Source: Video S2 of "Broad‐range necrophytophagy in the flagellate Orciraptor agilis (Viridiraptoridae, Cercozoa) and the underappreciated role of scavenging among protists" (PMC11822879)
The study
The authors offer many algae, cyanobacteria and fungi, live or freeze-killed, to cultures of the freshwater flagellate Orciraptor agilis (Viridiraptoridae, Cercozoa) in its foraging stage, and watch by light microscopy how it behaves towards each.

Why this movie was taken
It belongs to the part on food organisms embedded in gelatinous material. Here the food is a palmella (cells held together in mucilage) of the cryptophyte alga Chroomonas sp.; the caption does not say whether it is live or freeze-killed, but it is probably freeze-killed. Washed food cells were added to O. agilis cultures in demineralized water at about 20 °C. Single-panel transmitted-light time-lapse, probably on an inverted microscope with a colour camera; no fluorescent marker, so colours come from the cells and the optics. The strain (OrcA01 or OrcA03) is not stated. The printed clock, in seconds, runs from 0 to 1542; frames are about 6 s apart, inferred from the frame count. No scale bar is visible in the frames seen.

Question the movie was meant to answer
How, if at all, does O. agilis interact with the Chroomonas palmella, and over what time?

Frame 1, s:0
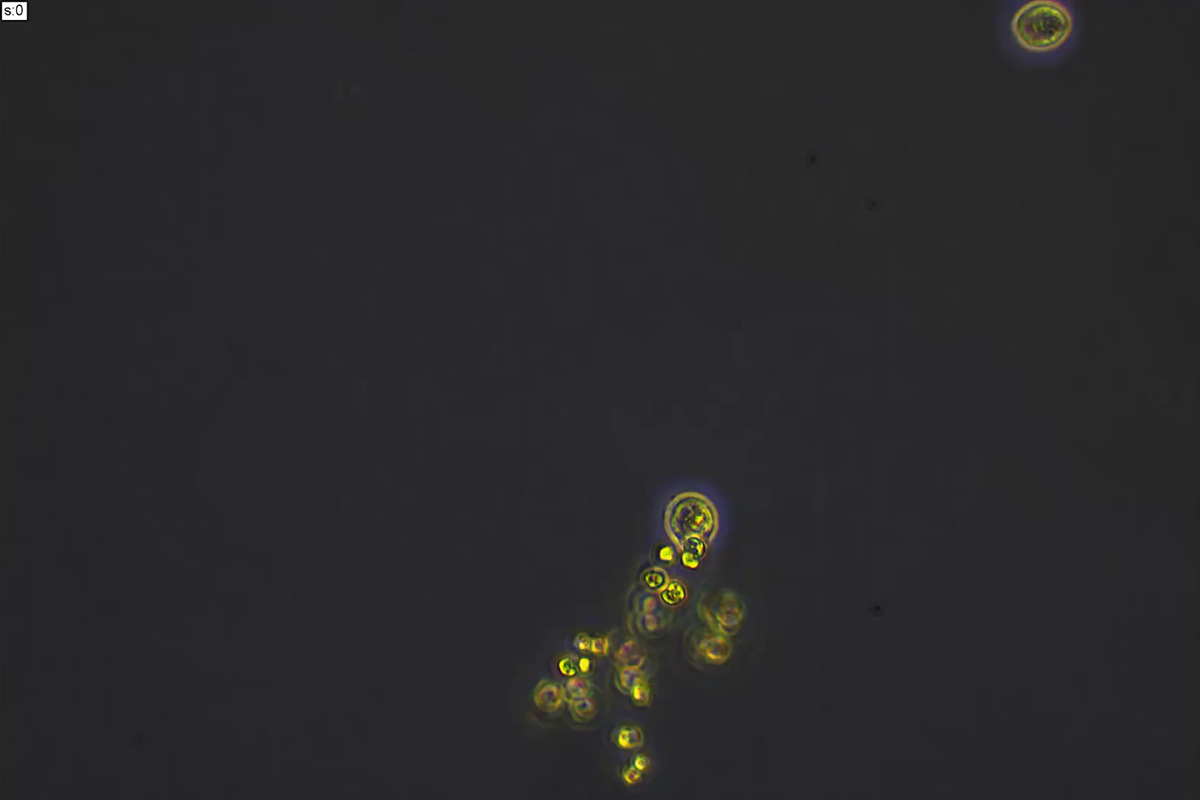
The predator here is Orciraptor agilis, a colourless flagellate that, from other work, glides over surfaces on its posterior flagellum and eats mainly dead algae. On walled green algae it presses an actin-rich lysopodium against the wall, cuts a hole, probably with secreted carbohydrate-degrading enzymes, and takes in the contents by phagocytosis. Chroomonas sets a different problem: cryptophytes have a thin proteinaceous periplast instead of a cellulose wall, but in a palmella the cells sit in mucilage. To feed, the flagellate must reach them through the gel or pull them out, and may then engulf them whole. If they are freeze-killed, they cannot swim away or discharge ejectisomes in defence.

The palmella is now a loose chain of small pigmented cells at several depths. Their spacing without visible walls fits an embedding gel, though the mucilage itself gives no contrast. At one end a much larger rounded cell, probably O. agilis, tapers toward two small algal cells at its base, so contact and perhaps ingestion have already begun. Its granular, pigmented interior suggests earlier meals. A similar large round cell lies far from the colony, probably a second, well-fed flagellate. No flagella are resolved, and one frame cannot show whether the attached cell is pulling, engulfing or merely resting.

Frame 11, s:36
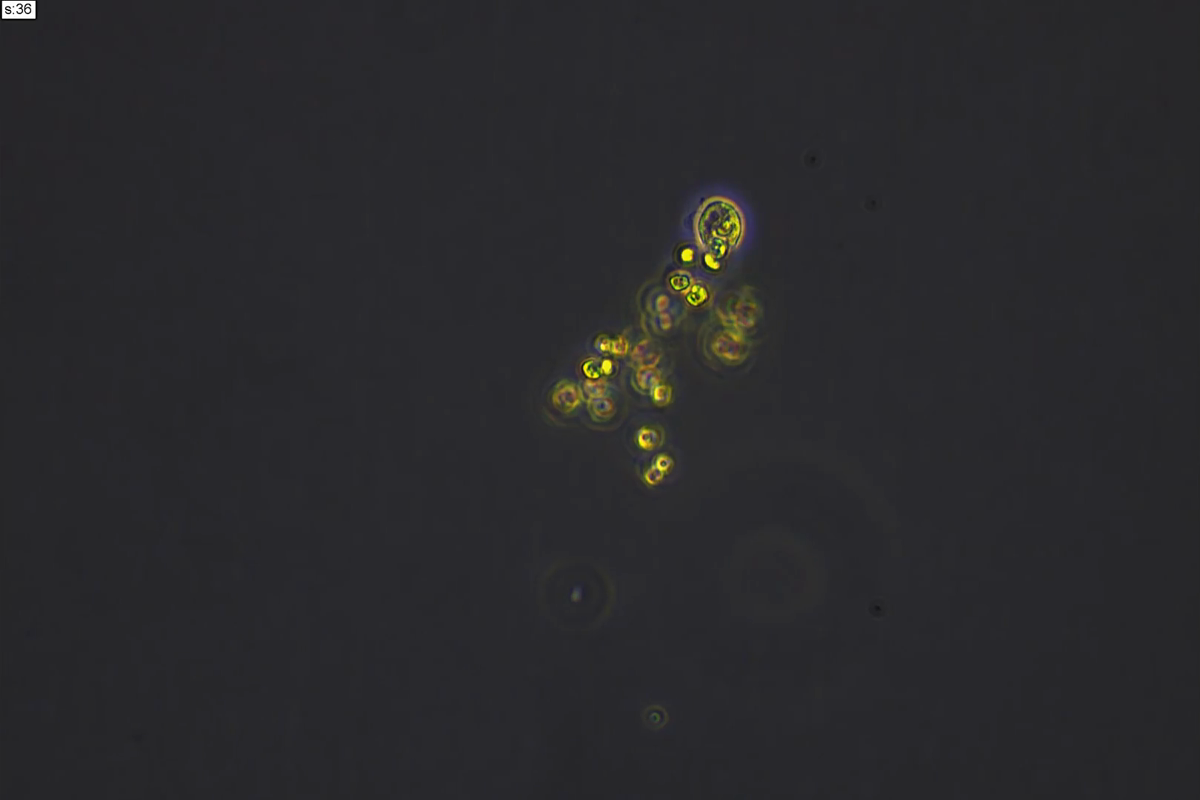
The flagellate stays attached to the palmella and probably begins to enclose the alga at its tapered end. Its body lengthens from nearly round to oval, and the nearer of the two algal cells at its base now lies more within its outline, while the outer one still protrudes. That fits a phagocytic cup advancing over the prey, driven by actin as in other phagocytes, although the cell's rotation or the refocusing near 24 s could produce some of this difference.

The algae keep almost the same spacing while flagellate and colony drift together, so the mucilage still behaves as one cohesive body. The drift does not show that the flagellate is towing it; water flow could do the same. The large jump between 9 and 18 s is a stage shift, which also took the second round cell out of view. Before that, this cell had shifted and changed outline independently of the colony, supporting its reading as a second live flagellate.

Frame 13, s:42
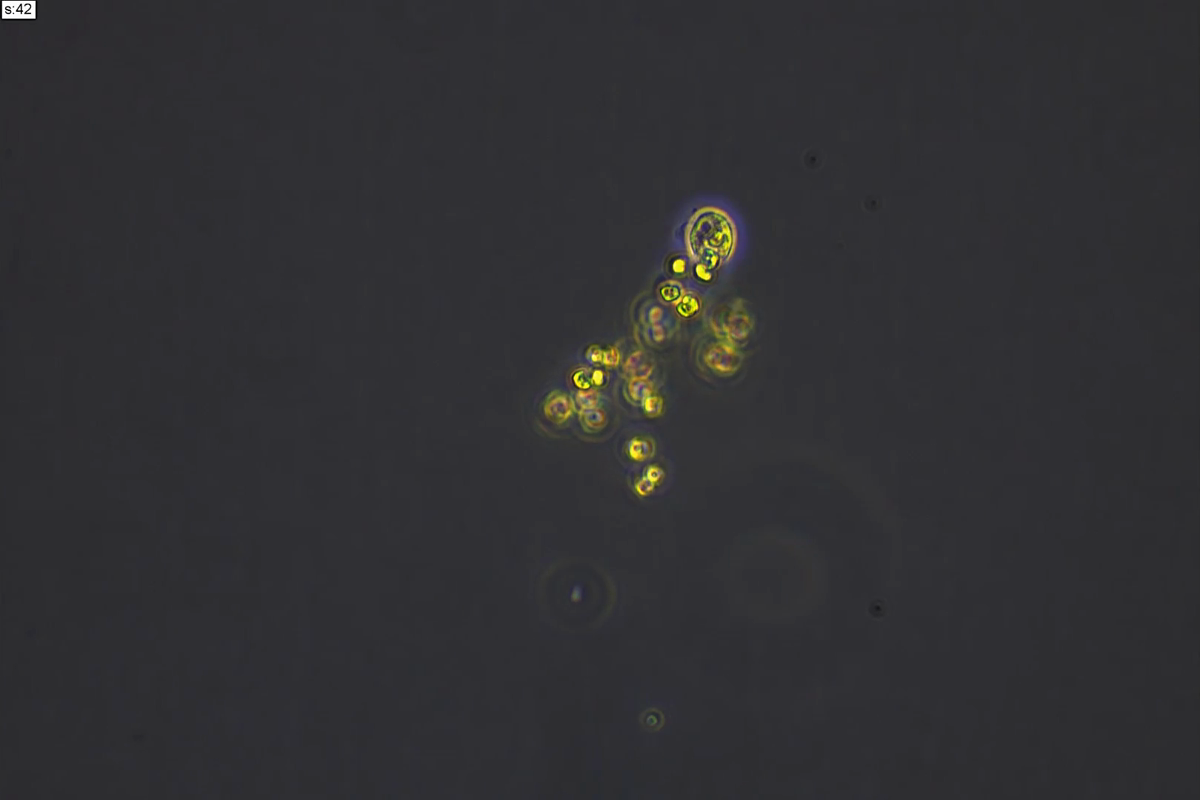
The flagellate keeps its hold on the palmella, but ingestion does not visibly advance over these 6 s. The inner alga stays at the flagellate's tapered base and the outer one still projects from it, both about as far from its opposite end as before. If a phagocytic cup is forming, it has paused or is moving too slowly to detect here, so the earlier suggestion of enclosure remains unconfirmed. Slight changes in the flagellate's granular interior could reflect vacuole movement or a small rotation.

Flagellate and algae shift together with their spacing kept, so the contact holds and the mucilage still transmits movement through the whole colony. The movement runs from the flagellate toward the colony, leaving the predator at the trailing end, which argues against towing. A small free particle drifts the same way but less far, so water flow differing with depth is probably responsible, though a push from the flagellate cannot be excluded.

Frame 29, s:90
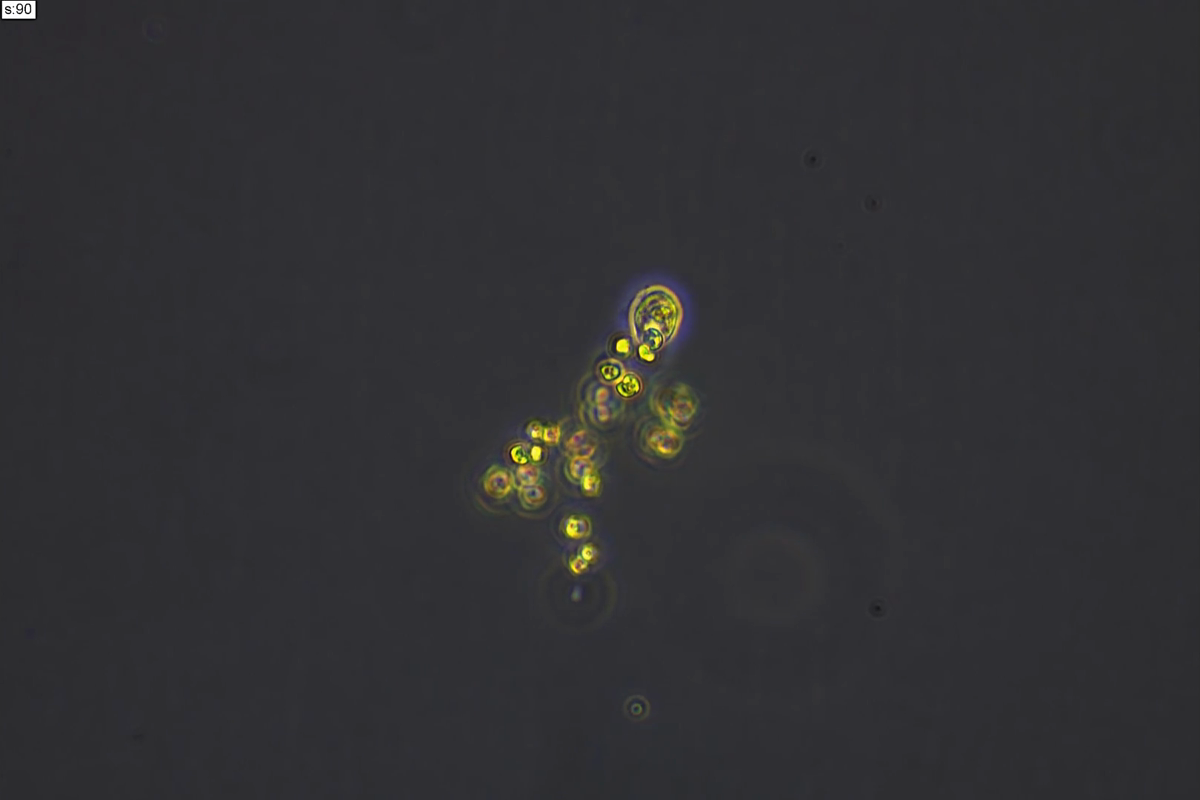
The flagellate keeps its grip on the palmella and shapes its front around the prey, but takes in no further alga over these 48 s. Its outline becomes more pear-shaped, narrowing to a cuff that flanks the inner alga, while the outer alga still projects about as far as before. A phagocytic cup held by cortical actin would look like this, but the inner alga could also lie just above or below the flagellate. Inside, dark vacuole-like spaces give way to curved layers, so the contents are probably circulating or the cell is turning.

The algae move with the flagellate almost as one rigid body, rotating only slightly, so the mucilage is neither visibly tearing nor releasing cells. This steady movement continues with the predator trailing, whereas the free particle wanders and ends with little displacement. That weakens the earlier explanation by flow alone: the flagellate may be pushing, perhaps by flagellar beating, though flow at another depth remains possible.

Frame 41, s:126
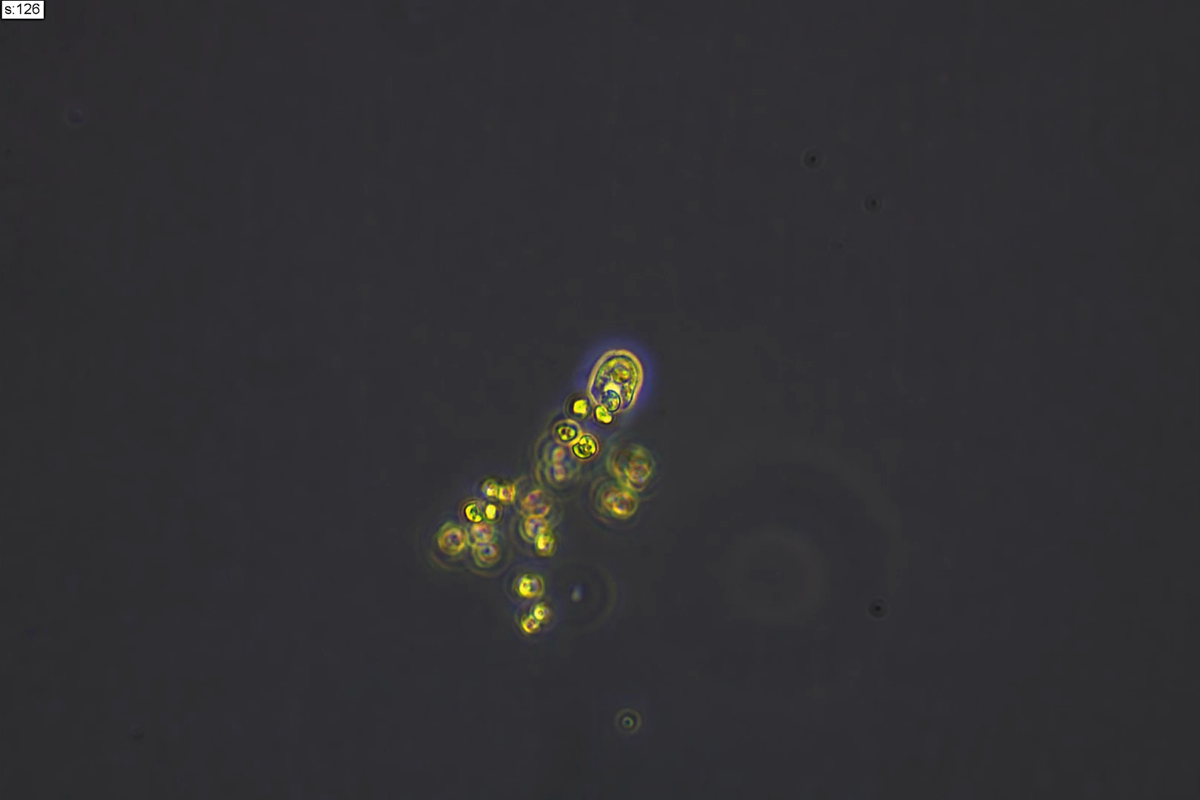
The flagellate widens its front around the inner alga, but still does not draw it deeper. The tapered base seen at 90 s has become a blunter, U-shaped opening whose rims flank the alga, with a clearer space just behind it. The inner and outer algae remain about as far from the flagellate's opposite end as before, so the cell has changed shape without visible uptake. Cortical actin is probably remodelling the lip of a phagocytic cup, and the clear space could be a forming food vacuole. A slight roll of the cell could give a similar view.

The palmella keeps its layout while moving steadily with the flagellate, turning only a little, so its gel still holds and no cells come loose. The predator still trails, and the free particle again wanders with little net displacement. This favours a push from the flagellate somewhat more than uniform flow, but no beating flagellum is resolved and a current at another depth remains possible.

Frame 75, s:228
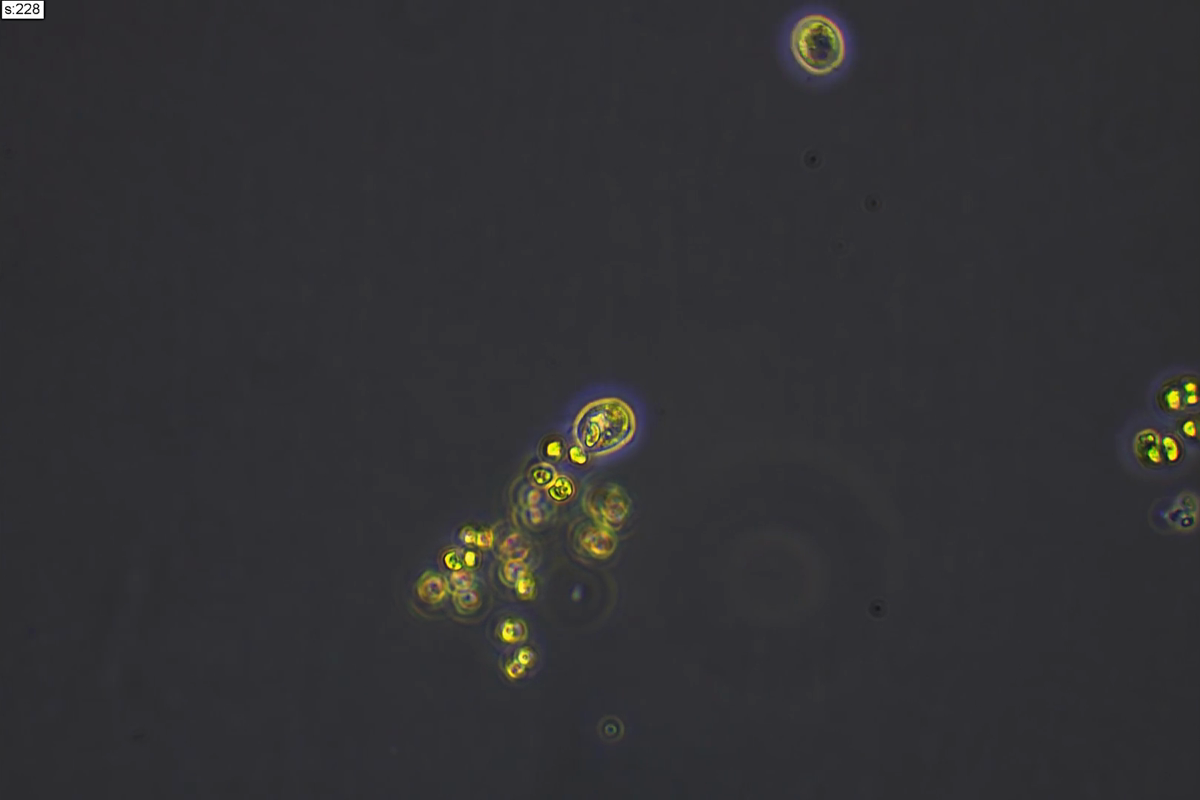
The flagellate now closes its front around the inner body, so uptake of one alga is probably complete or nearly so. The rims that flanked this body gradually come together, and the gap between it and the outer alga widens. By 228 s it lies inside a smooth oval outline with clear space around it, as expected when a phagocytic cup seals into a food vacuole. It does not move appreciably closer to the flagellate's far end, so the lip advanced more than the prey was pulled inward. The flagellate also turns relative to the colony, so overlap of a body above or below it remains possible. The outer alga stays outside, near the cell surface, and the palmella remains intact.

The colony almost stops, then moves again as a second large round cell and another algal clump arrive. All three drift in roughly the same direction, though at different speeds, so water flow is likelier than the push favoured earlier.

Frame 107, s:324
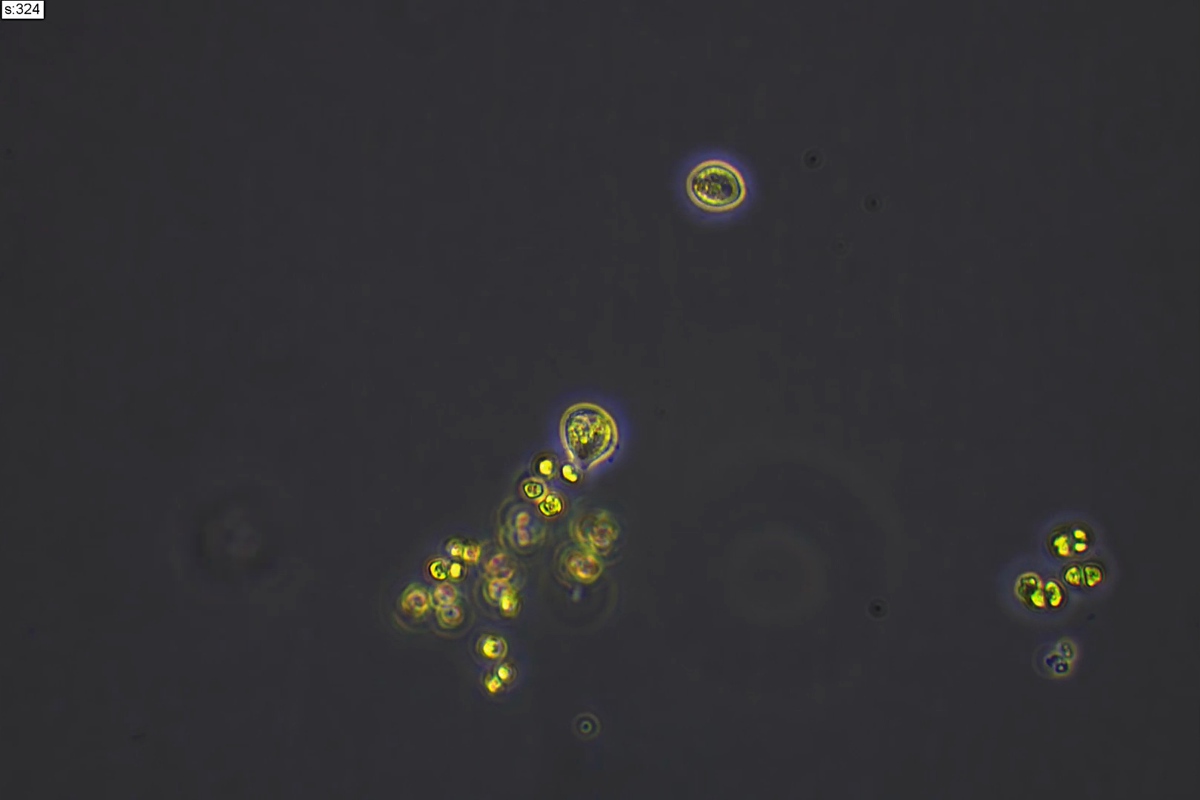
The flagellate carries its enclosed alga inward and turns its front to the next one. As the oval body rounds up, the rimmed alga moves from just inside the base toward the cell's middle, where it stays clear until about 312 s, as expected of a sealed food vacuole being carried deeper. It then becomes harder to separate from the granules as the cell turns. From about 290 s the cell narrows into a teardrop whose tip comes to lie against the alga left outside, as if a new actin-rich front were gripping it. No further uptake is visible: this alga keeps its distance from its neighbours, so it has not been pulled from the mucilage. The flagellate's main body draws slightly back from the nearly still colony while its tip stays attached, so it may be tugging.

The second round cell and the other algal clump drift together much faster than the palmella, so the palmella is probably anchored or in slower water. This cell alternates between oval and round as it drifts, probably by tumbling, so its movement is weaker evidence of a live flagellate than I suggested earlier.

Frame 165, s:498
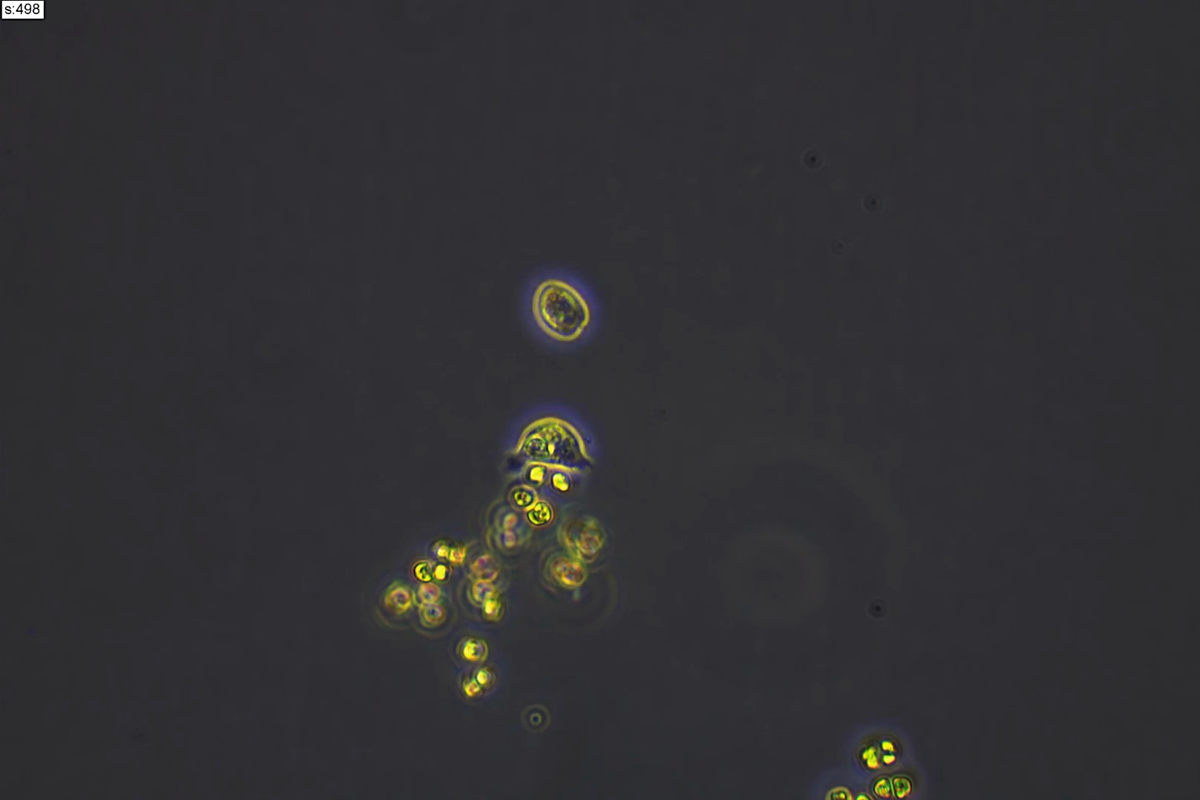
The flagellate gives up its narrow hold on one alga and spreads a broad feeding front across the palmella. By 354 s the teardrop tip has withdrawn and the cell is round. From about 411 s the side facing the colony flattens, fastest after 441 s, and by 498 s the cell is a dome whose wide base spans two algae, with thin, ragged margins on both sides. The base probably rests on the mucilage, since a narrow gap separates it from the algae. An actin-rich lamella, perhaps like the lysopodium used on walled algae, could be spreading over the gel, possibly to engulf or digest it; the movie shows neither.

Both algae keep their spacing to each other and to the pair behind, so the possible tug at 324 s freed nothing. A rounded body, distinct inside the flagellate again from 354 s, supports a food vacuole from the earlier uptake. The second round cell drifts closer, still tumbling, without contact.

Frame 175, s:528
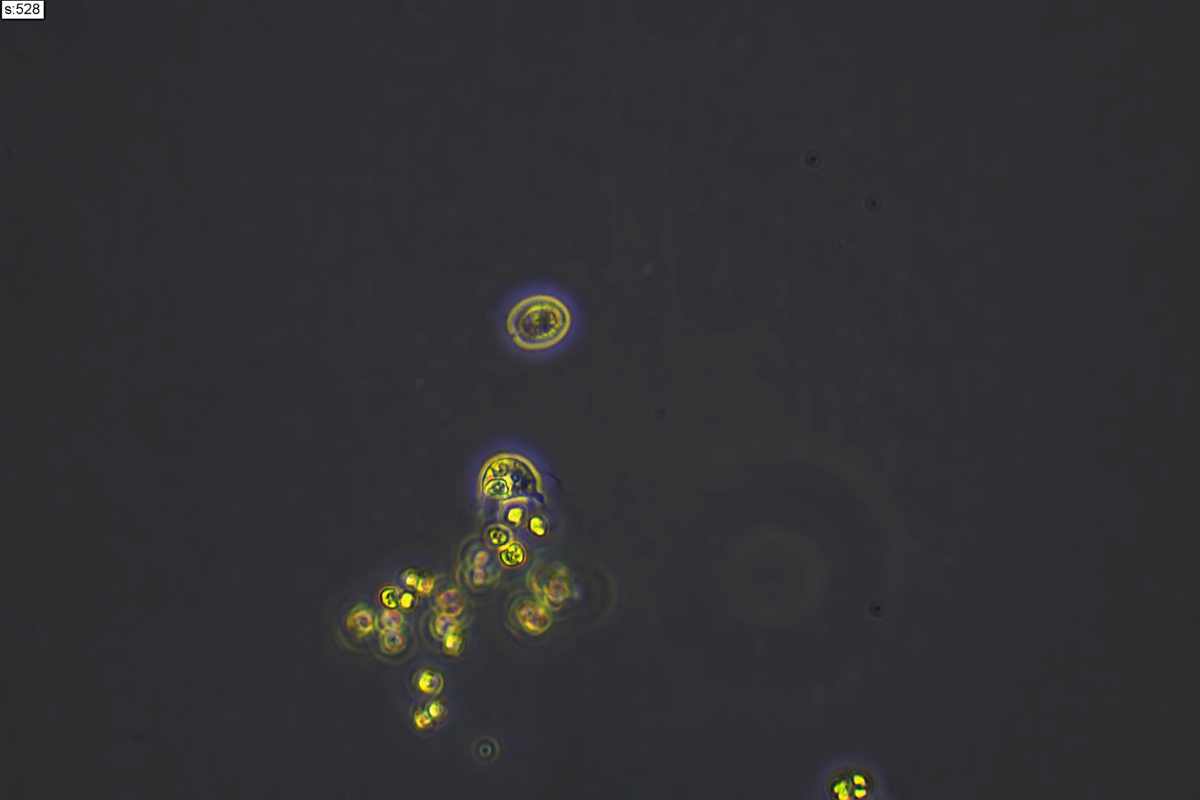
The flagellate shifts its broad feeding front sideways over the palmella without taking in another alga. Mainly between 507 and 519 s, the dome moves toward the nearer of the two facing algae and narrows slightly. Its ragged margins draw in, and on that side a thin, faint edge now runs down beside the alga. Cortical actin is probably withdrawing one part of the lamella while extending another, perhaps to wrap the alga or its mucilage, though a roll of the cell could contribute. Both algae stay outside, still separated from its base by a gap. Inside, a round body with a clear rim becomes more distinct beside another, as expected of food vacuoles shifting or turning into view.

The colony turns slightly but keeps its spacing, so the gel shows no sign of giving way. It now drifts at about the same speed as the other algal clump, which favours slower water over the firm anchoring I suggested at 324 s.

